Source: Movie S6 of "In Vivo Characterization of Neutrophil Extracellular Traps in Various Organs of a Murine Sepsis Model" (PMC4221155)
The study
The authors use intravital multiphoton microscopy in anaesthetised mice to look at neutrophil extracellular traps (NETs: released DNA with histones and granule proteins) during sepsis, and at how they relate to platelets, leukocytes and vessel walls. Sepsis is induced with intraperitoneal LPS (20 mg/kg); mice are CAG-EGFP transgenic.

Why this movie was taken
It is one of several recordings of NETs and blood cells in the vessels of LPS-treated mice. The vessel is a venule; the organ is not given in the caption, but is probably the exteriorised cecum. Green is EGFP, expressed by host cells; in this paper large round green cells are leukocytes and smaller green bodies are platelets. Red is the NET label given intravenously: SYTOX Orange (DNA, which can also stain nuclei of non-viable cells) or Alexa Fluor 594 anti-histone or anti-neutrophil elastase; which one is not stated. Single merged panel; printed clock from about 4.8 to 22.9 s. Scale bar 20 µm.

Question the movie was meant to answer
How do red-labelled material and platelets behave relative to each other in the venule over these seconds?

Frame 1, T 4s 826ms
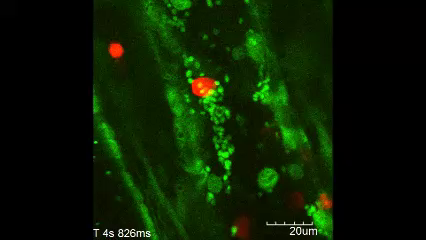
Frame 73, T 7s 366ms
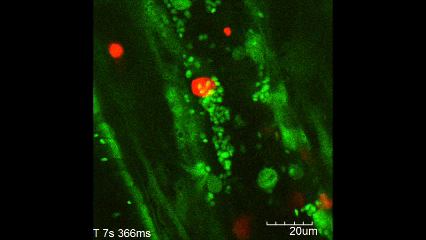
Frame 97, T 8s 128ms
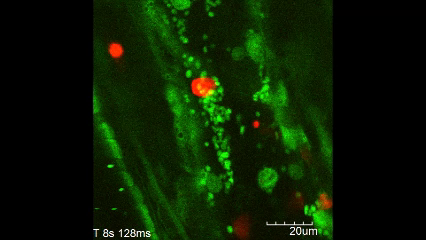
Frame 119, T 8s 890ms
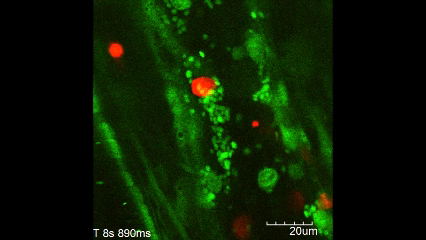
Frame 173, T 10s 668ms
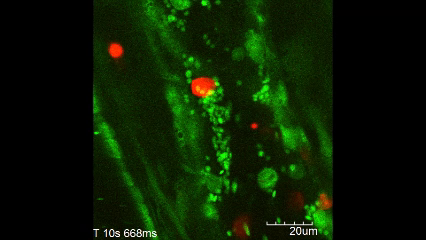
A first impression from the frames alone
A faint label-positive smear lies beside the capture site before the particle arrives and remains after it leaves. Seen: from the first frame a very dim label-positive haze extends into the lumen from a thin EGFP- and label-positive sliver on the opposite wall. The particle, arriving at 7.4-7.9 s, stops at the luminal, upstream end of this haze. The haze is still faintly visible after the particle leaves, and a platelet lies on it at about 21.8 s. The notes invoked an unseen strand to explain the capture. Inference: this could be a dilute or out-of-focus NET strand or sheet anchored at the wall, making it the only candidate here for extended NET material rather than a round body. It could equally be a labelled cell below focus, like the other dim round labelled bodies downstream.

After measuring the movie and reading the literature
Dim red patch beside a briefly stopped particle
In a small vein of a septic mouse, a faint, stationary patch of red label sits between the vessel wall and the spot where one small red particle stops for about 13 seconds, but nothing shows that the patch is a DNA strand, that it is joined to the wall, or that it holds the particle.

The deciding tests, a z-stack, co-labels and DNase, do not exist for this movie, so what the patch is cannot be settled. The shape control for thin strands also failed.

What is seen: a faint red patch lies between the wall and the place where one small red particle stops. It exceeds the lumen by more than 3 robust SD in 71 of 71 scans, and beats every control box in 18 of 18 scans where the particle is absent. It is there from the first scan and survives removal of green bleed-through, so it is not the particle's blur or a video trace. The patch is about 5 x 3 um. The first reader's link to the wall sliver is not confirmed: the label dips between them in 3 of 3 periods, though not to background.

Two readings remain close. Size and aspect match other dim bodies in the field, one red body in the Movie S7 z-stack becomes a dim compact patch out of focus, and platelets overlie the patch core in 5 of 71 scans. This favours a labelled nucleus or clump out of focus (about 50%). Against it, the patch and the sliver lose 42% and 58% of their net label while 7 of 7 other red regions keep 86-106%, with little change in sharpness or position. A sparse NET remnant that bleaches or moves would fit that (about 40%), although no filament is resolved as in S1 and S2.

Capture by the patch is weaker still, about 15%, from one event. The particle stays about 13 s, creeps away from the patch, dims, is touched by a platelet and leaves. The patch label shows no step, and excess label round the particle does not point to it. A platelet-sized green body is stationary about 10 um downstream, so unlabelled adhesive material or the vessel floor could be holding both. Cause is untested. No similar event appeared in the few frames viewed from five other movies.

Fig 5-i prints the scan just before lodging; patch and sliver are visible but unmarked, and the passages read discuss only the large red body with platelets. Wall-adherent venular NETs are in the same paper, VWF-anchored NETs in PMC4389265, and vesicles caught by NETs in PMC10897202. What is left as new is one ordinary, unidentified patch.

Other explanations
(1) Thin or dilute NET sheet, strand or remnant by the wall: about 40%. For: fades with the sliver, unlike 7 of 7 other regions; signal in the dip stays above lumen. Against: dip in 3 of 3 periods; no filament resolved, though filaments are seen by eye in S1 and S2; haze and sliver fluctuations uncorrelated after detrending (r=-0.04; low power).
(2) The patch, whatever it is, holds the particle: about 15%. For: position, in 1 event. Against: the particle creeps away from it; no step in patch label; excess label round the particle is weak and greatest up-right (3.7), not toward the patch at right or slightly below (2.8, 1.2). A dim platelet-sized green body is stationary at about (258,146), about 10 um downstream, throughout, so unlabelled adhesive material or the vessel floor could hold both. Untested: force or tether.
(3) Green bleed-through or video artefact: under 3%.
(4) Blur or afterglow of the particle: excluded, since the patch precedes and outlasts it.
(5) Autofluorescence: about 7%, untested; no unlabelled control movie.
(1), (3), (5) and the best guess compete; (2) is a separate question.

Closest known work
Nearest: PMC4221155 (source, opened): same movie; reports NETs adhering to venule endothelium, arrested cotton-like NETs and circulating fragments. New here is only the measured description of one unmarked patch beside one stopping place.
PMC4389265 (opened): NETs anchored to liver sinusoid walls partly by VWF, shown with DNA, histone and elastase stains and VWF block/ADAMTS13. Same idea of wall-anchored NETs; differs in organ, infection and having the tests missing here.
PMC10897202 (opened): in endotoxaemic mouse liver, vesicles bind NETs in real time. Same idea of NETs catching passing particles; differs in particle and vessel, and the catch is shown.
PMC7367192 (search listing only): DNA-VWF binding, a possible mechanism.

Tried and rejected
Bleed-through, codec artefact and particle afterglow: rejected. Continuity with the sliver: dip in 3 of 3 periods, not confirmed. Step in haze label at arrival or departure: none beyond steady decline. Label link to the particle: weak excess, not aimed at the patch. Platelet exclusion by the patch: not seen, 5 of 71 scans overlap its core. Patch-sliver co-fluctuation: none, low power. Whole-field focus drift as the cause of fading: unsupported, 7 of 7 other regions keep their label. Thin-strand shape control on S1 and S2: failed, because green background merged with red; those filaments were judged by eye only, so missing a faint strand here is not excluded. The strict control-box comparison was spoiled in 53 of 71 scans by the particle.

